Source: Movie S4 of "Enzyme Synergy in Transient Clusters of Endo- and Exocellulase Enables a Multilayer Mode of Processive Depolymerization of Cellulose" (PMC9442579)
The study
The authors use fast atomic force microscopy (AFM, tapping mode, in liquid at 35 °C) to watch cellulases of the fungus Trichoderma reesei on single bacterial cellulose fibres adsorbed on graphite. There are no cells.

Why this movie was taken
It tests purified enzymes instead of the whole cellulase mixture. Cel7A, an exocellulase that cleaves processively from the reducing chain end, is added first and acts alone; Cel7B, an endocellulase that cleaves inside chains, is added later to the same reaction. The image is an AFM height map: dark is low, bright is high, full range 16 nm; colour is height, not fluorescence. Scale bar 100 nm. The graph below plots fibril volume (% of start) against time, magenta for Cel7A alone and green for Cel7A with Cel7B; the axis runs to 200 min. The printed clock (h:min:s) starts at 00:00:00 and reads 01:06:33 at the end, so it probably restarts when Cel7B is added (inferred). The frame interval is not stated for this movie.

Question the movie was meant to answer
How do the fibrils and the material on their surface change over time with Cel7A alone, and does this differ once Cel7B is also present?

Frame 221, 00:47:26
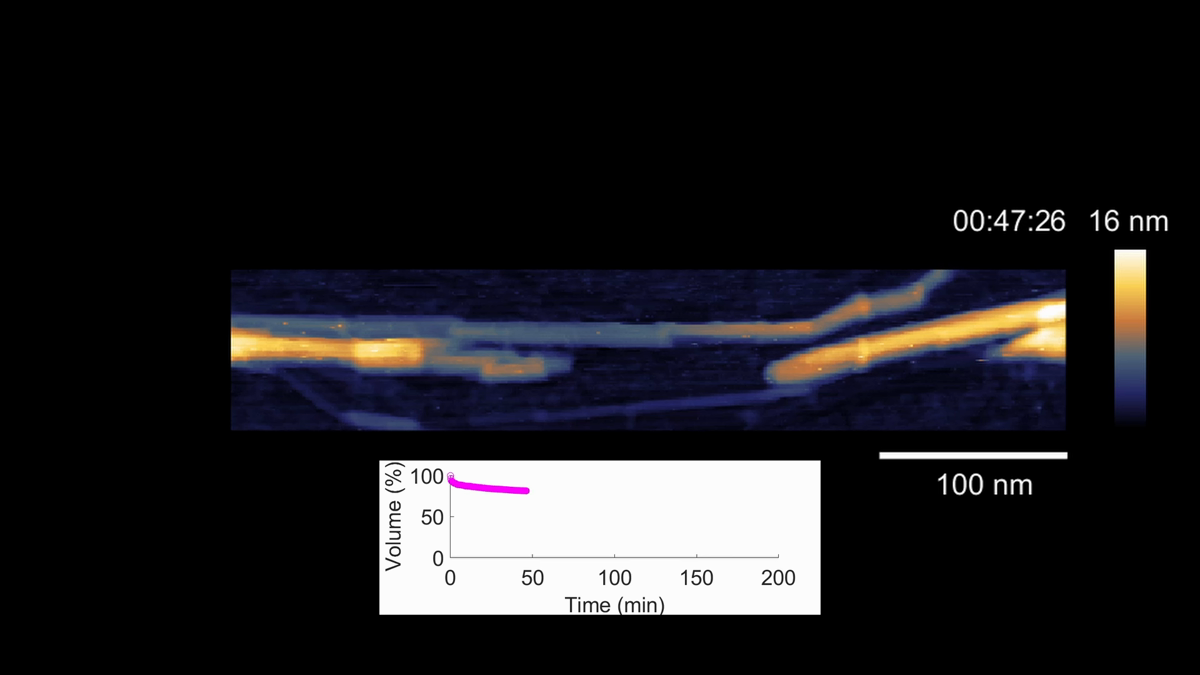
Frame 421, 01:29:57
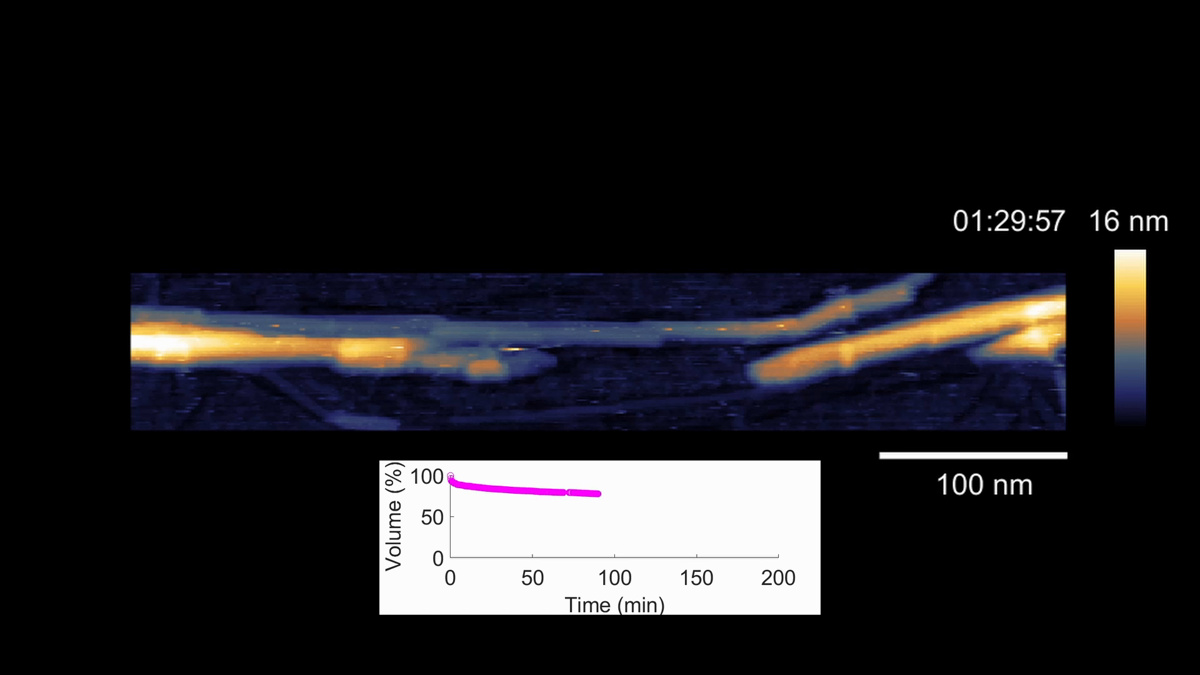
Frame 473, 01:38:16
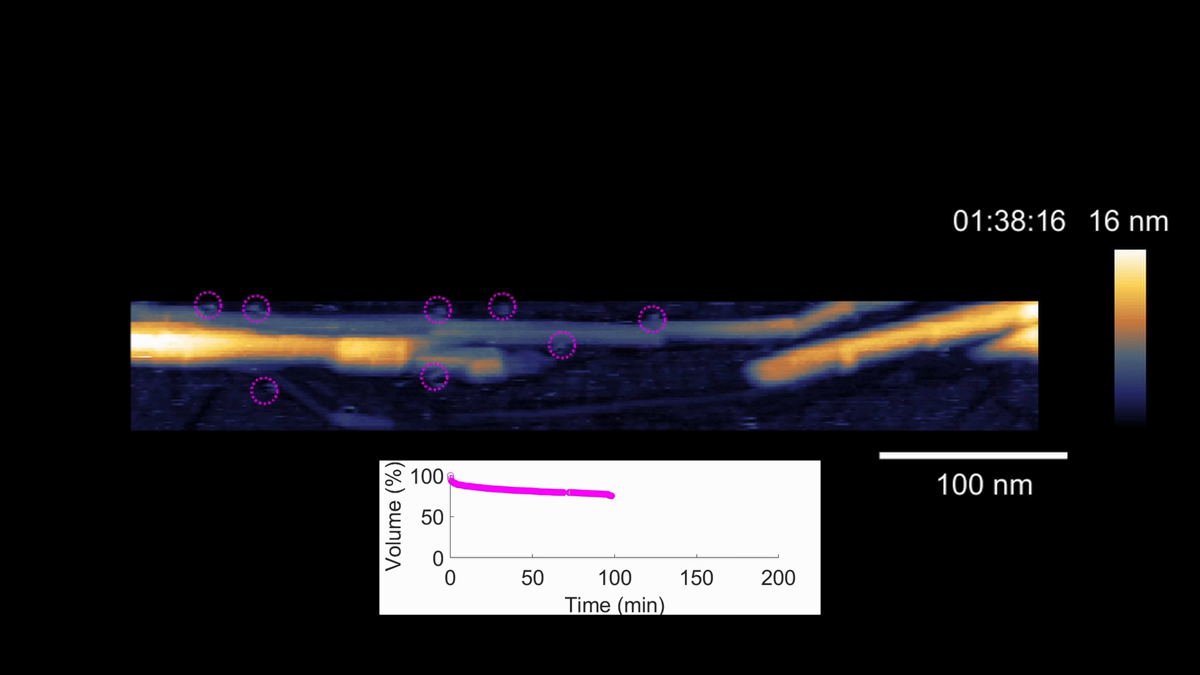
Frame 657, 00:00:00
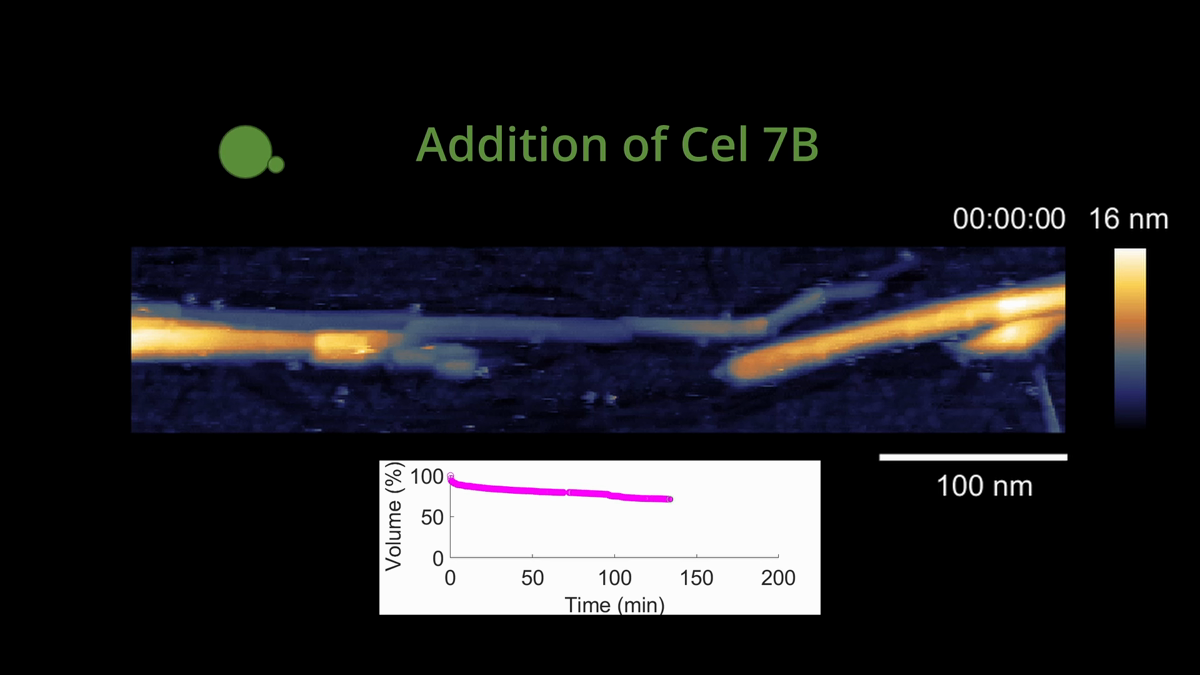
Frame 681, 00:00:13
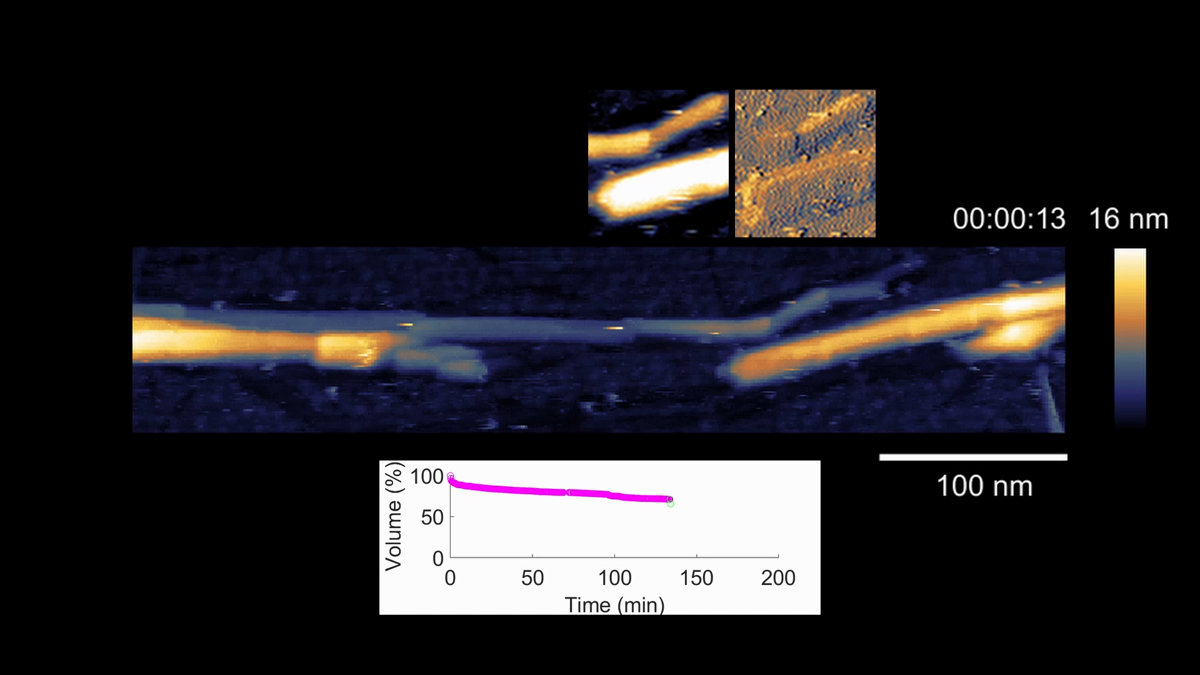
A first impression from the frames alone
Almost every receding front moves the same way along separate fibrils, and the one large end facing the other way never recedes. Seen: the left blunt end's block, the branch beyond its bend, the bridging fibril's free end, the left flank layer and the upper layer far along the opposite shaft (00:45:04-00:48:11) all draw back toward the left bundle. The only large end facing the opposite direction, the opposite blunt end, keeps its place for about 200 min even while its shaft thins. Known: Cel7A runs from the reducing end, and cellulose I chains lie parallel. Inference: the fibrils may share one polarity, as if laid down in one ribbon, so the retreat direction reads out chain polarity and the resistant end would be non-reducing. The earlier notes treated the resistant end alone. The raised segment matters most, because it lies on the same fibril as the resistant end and recedes from its opposite side. Caveats: there are few ends, the far side is partly cropped, and the side lobe faces the other way but was lost mainly by lowering.

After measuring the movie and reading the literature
Most fibril ends recede leftward, not all
On one bundle of cellulose fibrils, ends facing right were mostly eaten back while one large end facing left stayed put for about 200 minutes, but a small neighbouring left-facing end did retreat, and one-way erosion whose direction differs between fibrils was already reported by the same group in 2021.

The reader saw nearly all fronts draw back to the left, one large left-facing end never recede, and suggested one shared chain polarity.

The strong form fails a test the reader set. The side lobe beside the resistant fibril has a left-facing tip. Between about 5.7 and 12 minutes after Cel7B its 3 to 8 nm contours move about 9-16 nm to the right while its peak falls only from 13.2 to 12.3 nm. Two other left-facing edges shift right weakly. Timing of layer loss along the resistant shaft shows no significant direction: asymmetry -0.071, null SD 0.070. End labelling, Cel6A addition and a second purified-enzyme movie would be needed and cannot be done here.

What survives is narrower. I inverted colour to height, registered the frames and checked the registration on bare graphite. Of five named right-facing fronts, two show clean leftward retreat: the bridge end, about 179 nm in about 27 minutes, and a raised layer on the resistant fibril, about 35 nm. The branch, left core and flank agree but are mixed with lowering or not separately measured. Of five left-facing edges, two stay, one clearly retreats and two are weak. The large blunt end keeps its half-height edge within about 5 nm throughout.

One-ended erosion by a reducing-end enzyme is the likely reading for each fibril, but polarity is inferred. Packing is a serious rival for the resistant end: clusters start at loose ends and defects, and the blunt tip region also thins little. The layer edge receding on the same fibril speaks against packing alone.

Elsewhere, one fragment in Movie S2 loses its right end in two steps while its left end stays, though with the complete mixture. S1 and S3 cannot test the idea.

The source paper credits Cel7A with directionality, and Fig 3d shows the receding bridge and the unmoved end without comparing them. Several supplementary figures, including S2 and S4, were not opened. The same group's 2021 paper already states that single fibrils are degraded unidirectionally, that fibrils of one fibre can go in opposite directions, and that this persists with purified Cel7A and Cel7B. That covers the finding and fits the opposing side lobe. What is left is one same-fibril example of a resistant end, whose cause is untested.

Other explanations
Accessibility or packing (about 0.35 as the main cause of the fixed end): loose, thin or defective ends recruit clusters and the compact blunt end does not. For: the source paper places clusters at defects and loose ends; the region near the blunt tip also thins little, 10.1 to 8.0 nm, as a protected tip would. Against: a right-facing layer edge recedes on the same fibril.
Lowering seen as lateral motion: likely contributes at the core end, branch and late side lobe; against for the lobe at frames 820-930, where the peak is nearly held.
AFM tip or scan effect (about 0.03): against, the side lobe moves the other way in the same scans.
Drift or display artefact (<0.02 for the two clean fronts): against, background residual at most 6 px, against moves of about 65 and 334 px.

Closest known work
Nearest: PMC8576811 (opened by keyword; ACS Catal 2021, same group). It states that each fibril is degraded unidirectionally, that different fibrils of one fibre can be degraded in opposite directions, that this remains with purified Cel7A and Cel7B lacking Cel6A, and that fibril orientation is the determinant. SAME: enzymes, method, inference, and both directions in one field. DIFFERENT: in the passages read it does not follow one resistant end for about 200 min beside a receding layer edge on the same fibril. Its figures were not opened. Left as new: that one example.
PMC9442579 (opened): source paper, as above.
PMC5815216 (opened by keyword): restates that Cel7A moves from reducing to non-reducing end; studies an LPMO instead.
PMC8390518 (opening of abstract only): single-molecule tracking of Cel7A, reducing-end action.
A search for chain polarity in bacterial cellulose synthesis gave no primary paper.

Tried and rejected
First registration failed because the colour lookup included the colour-bar label; redone. Iso-height contours moving right along the resistant shaft after about 40 min looked like a rightward layer front, which would count against the reader; even thinning of a tapered shaft could give the same, so they are left undecided. The lag test did not settle direction. The 3.5 nm lobe contour in a check was contaminated by the shaft; the fixed band in a check was used. Bridge-end values after frame 1240 in a check merge with the flank layer and were not used. Kymographs of S2's first fibres mixed height and amplitude panels and were not scored.

